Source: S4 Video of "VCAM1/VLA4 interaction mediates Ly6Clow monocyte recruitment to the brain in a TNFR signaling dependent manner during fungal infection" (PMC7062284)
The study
The authors infect mice intravenously with the fungus Cryptococcus neoformans, which causes brain infection, and use intravital microscopy through a craniotomy window to study monocytes in the brain blood vessels. Mice have two monocyte subsets, Ly6C-high and Ly6C-low; CCR2 signalling is needed for the Ly6C-high subset, but not the Ly6C-low subset, to leave the bone marrow.

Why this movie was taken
It is a genetic test of which monocyte subset is involved. The mouse is CCR2rfp/rfp: RFP replaces functional CCR2, so the animal lacks CCR2 and cells that would express it are red. It was infected with 20 million C. neoformans 24 h before imaging. The field is the living brain of an anaesthetised mouse and includes a postcapillary venule. Single panel, red RFP channel; the paper does not mention a vessel or fungus label for this movie. The printed clock runs from 0 to about 2 min 25 s over 30 frames, about 5 s apart. No scale bar is visible in the frames.

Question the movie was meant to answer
Without CCR2, are RFP+ monocytes present in the brain venule after infection, and how do they behave there?

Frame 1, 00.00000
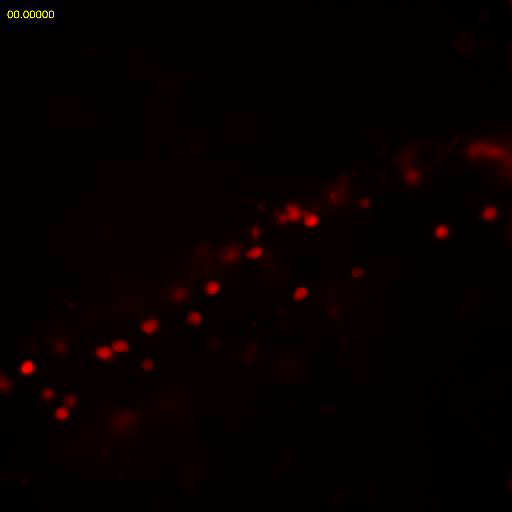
RFP+ cells, probably monocytes, are already in this brain venule at 24 h of infection, even though the mouse has no working CCR2. About twenty-five of them lie in a band crossing the field, which probably follows the unlabelled vessel, with the lower-lying cells perhaps marking its other wall.

Postcapillary venules are where leukocytes usually leave the flow. In inflamed venules elsewhere, endothelial selectins capture and roll them, then integrins binding ICAM-1 or VCAM-1 arrest them and let them crawl. Ly6C-low monocytes also patrol resting endothelium, using LFA-1 in other vascular beds. Yeast lodged in brain vessels could activate the endothelium, but no fungus is visible here.

CCR2 loss should hold most Ly6C-high cells in the marrow: in uninfected mice of this genotype their blood share falls by 84% [PMC4513281]. The test is whether RFP+ cells still reach and engage the brain endothelium. Their presence fits Ly6C-low monocytes, which do carry RFP in this reporter, some as brightly as Ly6C-high cells [PMC2965160]. But RFP reports only activity of the Ccr2 locus. Escaped Ly6C-high cells or NK cells, most of which are also RFP+, are not excluded.

Most cells are compact and rounded, a few slightly elongated, and some touch in pairs or a small cluster; dimmer, blurred ones probably lie at other depths. Sharp, round outlines suggest slow or arrested cells rather than free-flowing ones, but one frame cannot separate arrest, rolling and crawling.

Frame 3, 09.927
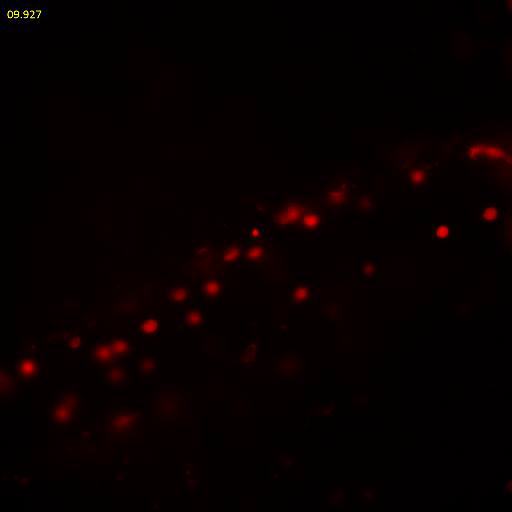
Without CCR2, RFP+ cells both hold firmly to this venule and roll along it, so the capacity to engage the brain endothelium does not depend on the receptor. Over ten seconds most cells, including the touching pair and the small cluster, keep their places, as integrin-anchored cells would under flow.

One cell near the lower-lying wall instead travels about three cell diameters in the first five seconds and nearly two in the next, passing beside the arrested pair. Assuming 10 µm cells and that this is one cell throughout, that is roughly 3.5–6 µm/s, far slower than free flow but many times faster than patrolling monocytes crawl in microvessels elsewhere, about 0.2 µm/s [PMC5742122]. It probably rolls on short-lived selectin or VCAM-1 bonds. At least two others advance about one diameter or less, mostly in the later interval, perhaps as slow rollers. All go the same way, which suggests the direction of blood flow.

Several cells sharpen while others blur, a focus shift rather than changing Ccr2-driven RFP.

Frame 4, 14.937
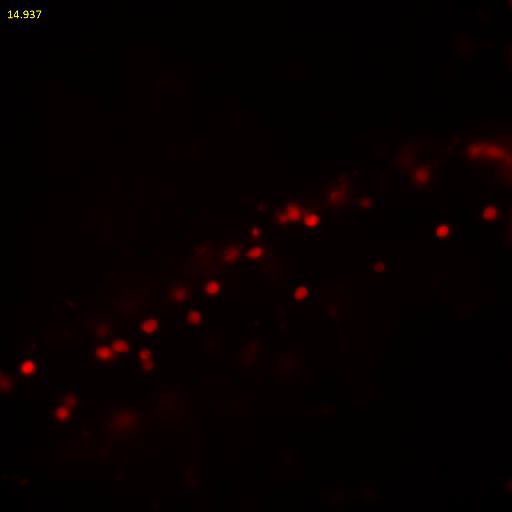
Rolling continues at two speeds among RFP+ cells that are otherwise firmly arrested, so a CCR2-deficient mouse still supports both weak and strong adhesion in this venule. The roller that passed the arrested pair has apparently moved more than two diameters farther, to lie against a stationary cell. At 10 µm per cell that is nearly 5 µm/s, a sustained pace that supports rolling on bonds breaking and re-forming under flow. Whether it will stop there or slip past is unclear.

A second cell, upstream of the pair, probably covered about two diameters beside it, though it dimmed and could be a different cell. A downstream cell advanced less than one diameter, about 1.5 µm/s, perhaps because it holds more bonds or meets weaker shear. All three head the same way, strengthening the inferred flow direction.

Most other cells stayed put, as integrin-held cells would. Sharper focus now resolves the touching groups into separate cells; it is not new clustering.

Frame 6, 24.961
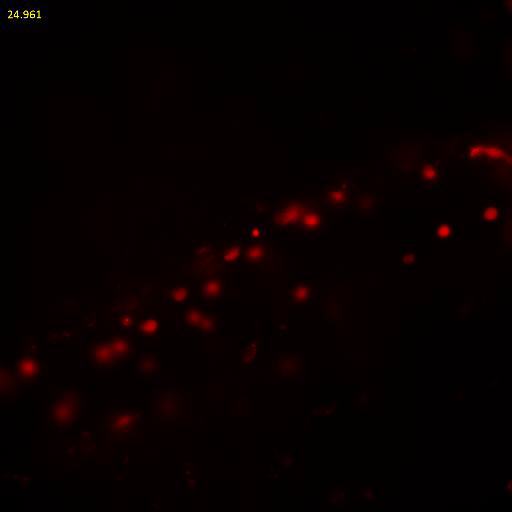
The RFP+ roller slips past the arrested cell it had reached, so that contact did not capture it. It covers about two cell diameters in the first five seconds and more than two and a half in the next, again about 4–5 µm/s at 10 µm per cell, and now lies beside another stationary cell. Its weak bonds to the wall probably keep breaking and re-forming without converting to firm adhesion.

Other cells change pace. The one just upstream of a firmly held cell moves over one diameter, then less than half, perhaps as more bonds or integrins engage. The cell near the lower-lying wall does the reverse, creeping under half a diameter and then going about one and a half, probably after some bonds let go. A third, farther downstream near the upper wall, edges steadily at roughly 0.5 µm/s, slow enough to be rolling or crawling.

All four move the same way, while most neighbours stay anchored. Without CCR2, rolling and arrest therefore still coexist; no roller has clearly become arrested.

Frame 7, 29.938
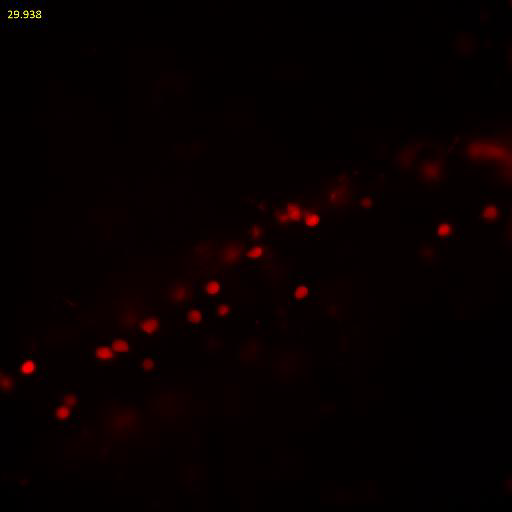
RFP+ cells keep rolling past anchored neighbours, and the roller followed so far has slowed without being captured. That cell, probably the same one, leaves the stationary neighbour it was touching and opens a clear gap, advancing about one and a half diameters. At 10 µm per cell this is near 3 µm/s, down from 4–5. More bonds or weaker local shear could slow it, but one slower interval does not show a transition to arrest.

Farther downstream, the cell near the lower-lying wall advances by a similar distance, keeping its recent pace. Both cells go the same way as before, as shear-driven rolling predicts. Most other cells, including the upstream pair and downstream cluster, hold position, so their adhesion withstands the same flow without CCR2.

The small companion now distinct beside an upstream cell was probably already within its earlier blurred outline, so focus, not new recruitment, best explains it.

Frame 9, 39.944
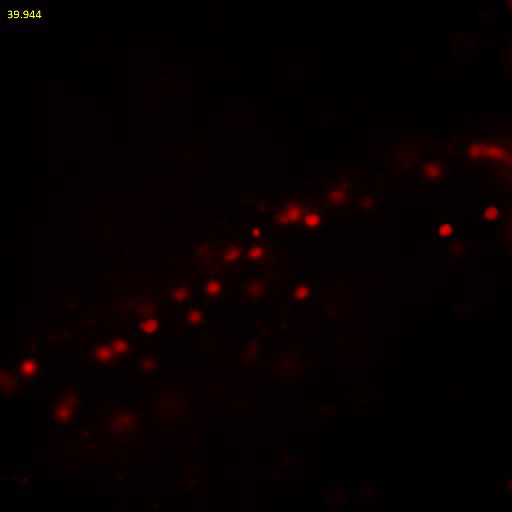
RFP+ cells are still rolling among anchored ones, and the roller followed throughout has settled into a slower pace rather than heading for arrest. It advances about 1.4 diameters in each five-second interval, near 3 µm/s at 10 µm per cell, so its drop from 4–5 µm/s was not momentary. It is probably balancing more bonds or weaker shear against the pull of flow. It also blurs while nearby anchored cells stay sharp, perhaps because it is following the curved wall to another depth.

The faint downstream cell near the lower-lying wall creeps about half a diameter, then jumps about one and a half past a held neighbour, consistent with bonds loading and then releasing. A dim upstream cell, harder to track, appears to edge past another anchored cell by roughly a diameter, mostly in the second interval.

The upstream pair and downstream cluster hold position, so firm adhesion without CCR2 has now lasted about 40 seconds. No roller has been seen to arrest.

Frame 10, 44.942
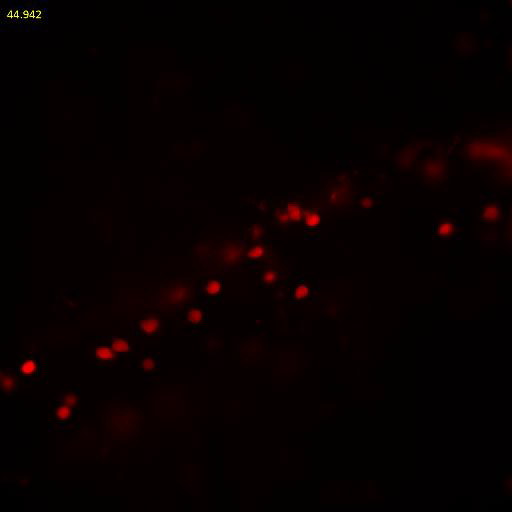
The followed RFP+ roller keeps moving along the venule without being captured, now a little more slowly. It advances about 1.2 cell diameters, roughly 2.5 µm/s at 10 µm per cell, compared with about 3 before. This is a small drop that could come from a few more bonds or a local dip in shear, and the cell is still well short of arrest. It sharpens together with several stationary cells while others along the upper edge of the band blur. A shift in focus therefore explains its earlier blurring at least as well as my suggestion that it was following the curved wall.

The pair, the downstream cluster and most isolated cells hold position, extending CCR2-independent firm adhesion to about 45 seconds. The faint cell near the lower-lying wall is no longer where it was; a very dim spot some two and a half diameters downstream may be it, again moving with the inferred flow. The dim upstream cell has probably rolled on rather than detached. It is no longer beside the anchored cell it was passing, and the next dim anchored cell gains about a quarter in RFP signal on its upstream side, as expected if the roller now overlaps it.

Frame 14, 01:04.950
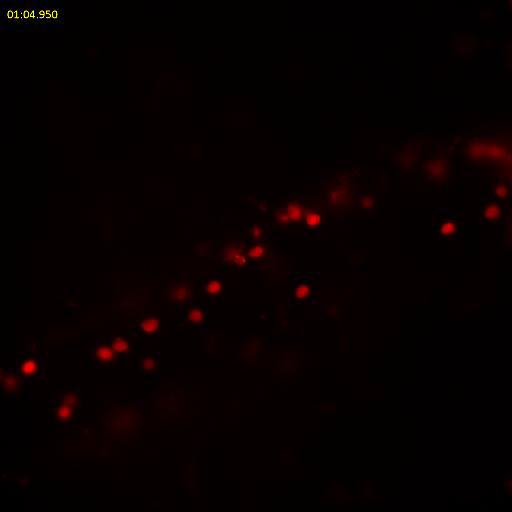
The followed RFP+ roller never arrests. It speeds up, slows and speeds up again, advancing about 2.1, 1.4 and 2.2 cell diameters in successive five-second intervals (roughly 4, 3 and 4.5 µm/s at 10 µm per cell). It is missing from its expected path by the end, so its slower pace was not a settled state, as I had suggested. Bonds forming and failing unevenly would explain this. A cell newly present beside a held downstream cell could be the same one, but only after a jump of some ten diameters, implying release and recapture. Another cell arriving is equally possible.

Upstream, the dim roller stays over a faint anchored cell until 50 seconds and is gone by 55, when that cell's signal returns to its earlier level, so it too was not captured. In the same frame a small, irregular RFP+ object appears between two anchored cells about three and a half diameters ahead. It may be that roller moved on, or another cell. It advances about one diameter, then barely moves beside one of them, perhaps slowing toward arrest, but one slow interval cannot prove that. The pair, cluster and most isolated cells hold, extending CCR2-independent adhesion to 65 seconds.

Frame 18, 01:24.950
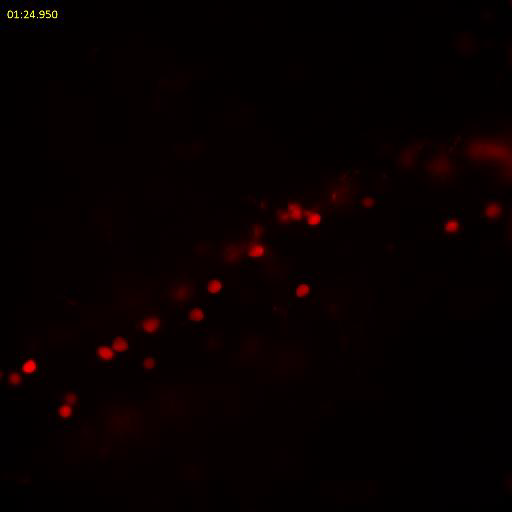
Fast rolling pauses among intact RFP+ cells, and the few still travelling move slowly enough to be crawling. The isolated downstream cell, the blurred cell near the upper wall and the cell at the upstream edge each advance in the flow direction, roughly a quarter to two-fifths of a diameter in 20 seconds. The isolated cell is not newly mobile: it had already crept nearly half a diameter in the first 65 seconds and has now roughly doubled its pace. At 10 µm per cell these speeds are near 0.1–0.2 µm/s, close to the 0.15–0.3 µm/s reported for patrolling monocytes in venules elsewhere [PMC5742122], though very slow rolling would look similar.

The small, irregular object had not arrested as I had wondered. It creeps at about 0.7 µm/s until it overlaps its anchored neighbour and can no longer be resolved, so capture there remains unproven. The newcomer beside the held downstream cell is gone within five seconds, evidence of a transient contact or passage rather than stable recapture.

Most others, including the pair and cluster, hold position. Firm adhesion without CCR2 has therefore lasted 85 seconds, but RFP still cannot identify the subset.

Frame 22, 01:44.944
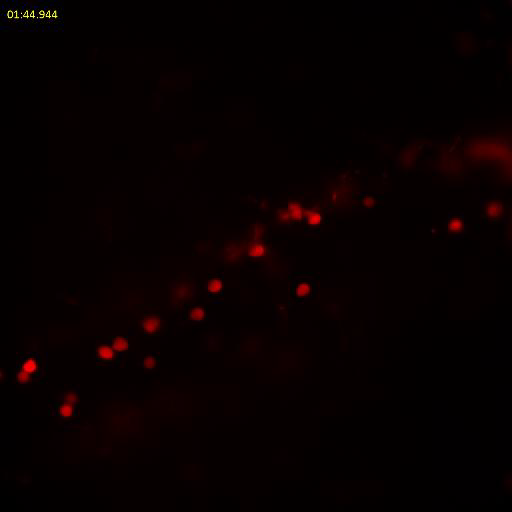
The fast-rolling phase has not resumed, and most RFP+ cells stay anchored, so CCR2-independent firm adhesion has now lasted 105 seconds. A few still creep along the wall. The upstream-edge cell advances about half a diameter, over half of it in one five-second step, and comes to lie against or overlap the bright anchored cell. The isolated downstream cell gains about a quarter diameter evenly, near 0.1 µm/s at 10 µm per cell. The blurred cell near the upper wall moves perhaps three-quarters of a diameter, faster than before.

The creeping cells look rounded, but that does not argue against crawling: in a companion movie of an uninfected mouse from this study, a monocyte described as crawling in a brain venule stays nearly round while moving at about 0.05 µm/s. Their shared downstream direction is less informative than upstream movement would be, because patrolling monocytes can go with or against the flow [PMC5742122]. Very slow rolling, or crawling biased by shear, remains equally plausible.

A faint RFP+ speck, much smaller than a cell and first seen at about 80 seconds, travels downstream at roughly 1.5 µm/s, perhaps a cell fragment or a barely focused cell.

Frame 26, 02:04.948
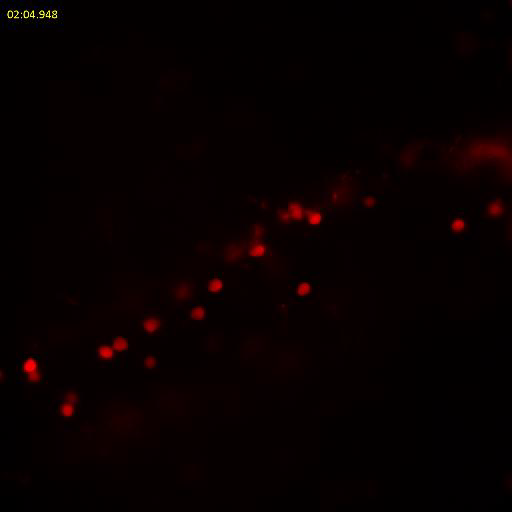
Contact with an anchored neighbour does not stop the creeping RFP+ cell at the upstream edge, so here, as with the earlier roller, cell-to-cell contact does not produce arrest. It slides along one side of the bright held cell to its downstream side, about three-quarters of a diameter in 20 seconds (near 0.4 µm/s at 10 µm per cell), and gains pace in the last interval. Its wall bonds are probably turning over under flow, but slow rolling and shear-biased crawling still cannot be separated.

The isolated downstream cell advances less than a fifth of a diameter, near 0.1 µm/s or below, approaching arrest. A blurred cell near the upper wall probably drifts toward the blurred group downstream.

The faint speck passes the isolated downstream cell at roughly 2–3.5 µm/s and is then lost near the next cell. No intact cell clearly rolls fast. The pair, cluster and most others hold, so CCR2-independent adhesion now spans 125 seconds.

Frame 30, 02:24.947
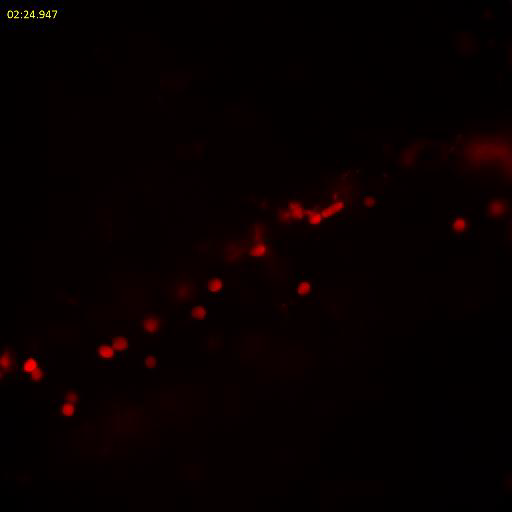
Most RFP+ cells stay arrested to the end of the movie, so firm adhesion without CCR2 now spans 145 seconds. The creeping cell at the upstream edge nearly stalls against its held neighbour, gaining no more than about a fifth of a diameter in 20 seconds, so its earlier quickening did not last. The isolated downstream cell moves barely more than the small shift shared by held cells, probably arrest. The blurred cell near the upper wall can no longer be separated from the curved group it was approaching.

Traffic continues past these anchored cells. Only in the last five seconds, another RFP+ cell appears at the upstream edge, and a rod, at least one and a half diameters long, appears just downstream of the cluster along the flow axis. It is only about 0.6 of a held cell's width, yet carries roughly twice an ordinary held cell's RFP signal. It is therefore unlikely to be a fragment; a bright cell stretched along the wall or two cells in line would fit, and a bright passing cell smeared during exposure is possible.

RFP+ cells therefore engage this venule by rolling and arrest without CCR2. This favours Ly6C-low monocytes, although RFP alone cannot establish subset, and no exit into brain tissue is seen.

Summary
Leukocytes leave flowing blood by forming short-lived bonds with endothelium, which let them roll, and then firmer, usually integrin-mediated bonds, which arrest them. RFP+ cells show both behaviours in this venule without CCR2. About twenty-five are present at the start, and most, including the upstream pair and the cluster, hold position for all 145 seconds. One cell rolls past them for the first minute, covering about 23 cell diameters in 60 seconds (2.5–6 µm/s, assuming 10 µm cells), and is lost by 65 seconds without being captured. A dimmer one rolls in bursts upstream, overlaps an anchored cell at 45–50 seconds and is gone by 55. Another rolls in jumps near the lower-lying wall and is lost by 45 seconds. All clear movement runs one way, probably with flow.

After about 65 seconds, sustained fast rolling by intact cells stops. Slow movement runs through the whole movie: a blurred cell near the upper wall advances about three to four diameters in two minutes, and an isolated downstream cell about one. The cell at the upstream edge creeps past an anchored neighbour and nearly stalls there by 02:25. A new arrival at 02:25 shows that traffic continues. No cell is seen leaving the vessel.

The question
The movie answers it partly. It clearly shows that RFP+ cells are present without CCR2 (0 s) and adhere durably (compare 0, 45, 85 and 145 s). Rolling shows best from 0 to 60 s and slow creeping from 65 to 125 s. Patrolling-type crawling is possible but not established: the creeping cells have suitable speeds, but they move only downstream, as slow rollers would. Their round shape decides nothing, since a monocyte described as crawling in an uninfected brain venule in this study is also round.

In uninfected mice of this genotype the blood share of Ly6C-high monocytes is 84% lower [PMC4513281], and Ly6C-low monocytes do carry RFP in this reporter [PMC2965160], so the result favours Ly6C-low monocytes. RFP cannot exclude escaped Ly6C-high cells or NK cells, most of which are also RFP+ [PMC4513281]. This movie has no uninfected control, and the study's companion movie of infected mice with one working Ccr2 copy, where many RFP+ cells also line the venules, is not a matched count. So it cannot show that infection caused the adhesion or that its extent is normal.

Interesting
1. The roller touches arrested cells without stopping (15–30 s), and the creeping cell slides around one (105–125 s). Arrest may depend on endothelial patches or the cell's integrin state, not on collisions. In the companion movie, where anti-VLA-4 was given during imaging, cells progressively leave the venules, which makes VLA-4 binding VCAM-1 the leading candidate for the hold. Confidence is moderate for the behaviour, low for the cause here. Test: block VLA-4 or LFA-1 in this CCR2-deficient mouse and map arrest sites against VCAM-1 and ICAM-1, with labelled yeast.

2. A curved RFP+ structure about three diameters long stays at the downstream edge throughout, sharpest at 25 s. It could be a spread monocyte, a cell in a side branch or outside the vessel, or several cells. Its persistence is certain, its identity unknown. Test: a vessel dye, z-stacks and a macrophage marker such as CD206.

3. The rod at 145 s is narrower than the round cells but holds about twice an ordinary held cell's RFP signal. That argues against a fragment and fits a bright stretched cell, two cells in line or a smeared bright cell. A companion movie shows a monocyte becoming rod-shaped inside a brain capillary, but no capillary can be seen here. Confidence is low, from one frame. Test: much faster imaging with membrane and nuclear labels.

